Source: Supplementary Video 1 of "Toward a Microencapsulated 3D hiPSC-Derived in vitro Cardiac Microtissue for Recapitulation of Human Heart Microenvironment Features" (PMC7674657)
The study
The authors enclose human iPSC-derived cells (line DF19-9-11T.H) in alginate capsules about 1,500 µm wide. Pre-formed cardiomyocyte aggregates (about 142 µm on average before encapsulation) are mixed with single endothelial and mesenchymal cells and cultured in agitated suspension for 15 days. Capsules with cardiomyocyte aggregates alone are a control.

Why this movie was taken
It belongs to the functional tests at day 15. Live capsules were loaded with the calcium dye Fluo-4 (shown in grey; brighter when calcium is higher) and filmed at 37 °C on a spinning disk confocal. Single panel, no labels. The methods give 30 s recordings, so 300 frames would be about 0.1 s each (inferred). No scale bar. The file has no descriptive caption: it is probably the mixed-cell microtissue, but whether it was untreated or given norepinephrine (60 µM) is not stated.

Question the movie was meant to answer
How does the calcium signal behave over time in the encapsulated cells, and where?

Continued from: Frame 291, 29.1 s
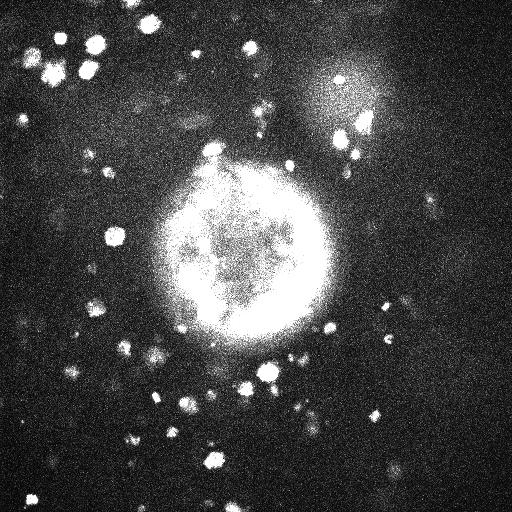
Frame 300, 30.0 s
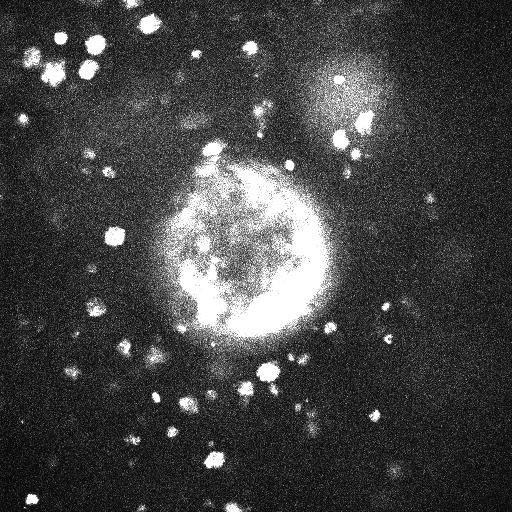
The aggregate completes its sixteenth rise and is partway through clearing it as the recording ends. Fluo-4, intermediate at 29.1 s, nears saturation across rim and core by 29.2 s. With the quiet baseline at 29.0 s, this brackets the upstroke within about 0.2 s.

In the core, calcium then eases only slowly to 29.7 s, drops most steeply by 29.9 s and is still falling at 30.0 s, with the dim rim patch following. The slow start may reflect L-type calcium entry and sarcoplasmic reticulum release partly offsetting removal until the action potential repolarises. After that, SERCA and the sodium-calcium exchanger would dominate. Dye saturation and the display ceiling could flatten the top similarly, though the dim, mostly unsaturated patch keeps a similar shoulder.

Over 30 s, the aggregate fires as one unit at about 31 beats per minute. The surrounding cells show no matching transient, so they seem electrically uncoupled at day 15, yet those just below it are pushed aside again with this last beat. The diffuse body beside it ends about 15% brighter than at the start. Whether norepinephrine was given remains unresolved.

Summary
The cardiomyocyte aggregate works as a spontaneous, electrically coupled and contracting pacemaking tissue. Fluo-4 shows sixteen calcium transients: one already under way at 0.0 s, then fifteen onsets from about 1.7 to 29.1 s, averaging 1.95 s apart (range 1.90 to 2.00 s), or about 31 beats per minute. Each upstroke takes about 0.1 s or less with no moving front. This fits an action potential spread through gap junctions (not imaged), with L-type calcium entry triggering sarcoplasmic reticulum release, both of which hiPSC-cardiomyocytes use in other work [PMC3069979]. Calcium then stays high, falls steeply at roughly 0.6 to 1 s and is close to rest by about 1.3 s, probably cleared by SERCA and the sodium-calcium exchanger. Resting signal drifts down only a few percent, as does the background, so bleaching is likely and release and removal seem balanced. Surrounding rounded cells, probably mainly endothelial and mesenchymal, show no matching transient, but the beating gel moves them.

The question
The movie answers the question clearly for timing, partly for location. Calcium rises and falls regularly throughout the aggregate's imaged plane, rim and core together: compare near-peak 0.0 and 23.8 s with recovery at 8.8 and 16.7 s, and the final decline at 30.0 s. The kymograph's vertical rising edges show near-synchronous activation along its line. They cannot locate the pacemaker or resolve conduction faster than about 0.1 s per crossing. Saturation hides true amplitude and much rim recovery, and out-of-focus light may contribute to the core, although a dim, mostly unsaturated rim patch follows the same time course. Single cells show no beat-locked calcium signal, but Fluo-4 cannot identify them. Without a comparison recording, any norepinephrine effect remains unknown.

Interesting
First, the aggregate moves its gel. Cells just below it shift away at every beat by about 1% of its width, peaking about 0.2 s after calcium rises and returning by about 0.85 s, before calcium is fully cleared. Several cells above and to the side are drawn slightly toward it, and distant cells move far less. Contraction thus probably shifts or reshapes the aggregate, a mechanical coupling without calcium coupling. Confidence is high for beat-locked motion, moderate for its form. Tracking beads in the alginate in three dimensions, with and without blebbistatin, would test it.

Second, a diffuse out-of-focus body beside a few single cells is stable for about 10 s, then brightens with increasing speed, ending about 15% higher while the background fades. Its faint beat modulation is little more than the stray light nearby. It could be a slow calcium rise, dye accumulation or focus change in a deeper cell cluster. One interior spot of the aggregate also rests slightly brighter from about 25 s. Confidence is high for brightening, low for cause. Z-stacks, a calcium-insensitive dye and cell-type markers would separate these.

Third, the pacemaker is very regular, with perhaps 2% lengthening: the first five intervals average 1.93 s and the last five 1.97 s. Confidence is high for regularity, low for drift, which is about as large as the beat-to-beat scatter. Longer recordings at lower light, and If or sodium-calcium exchanger inhibitors, would test light stress and mechanism.

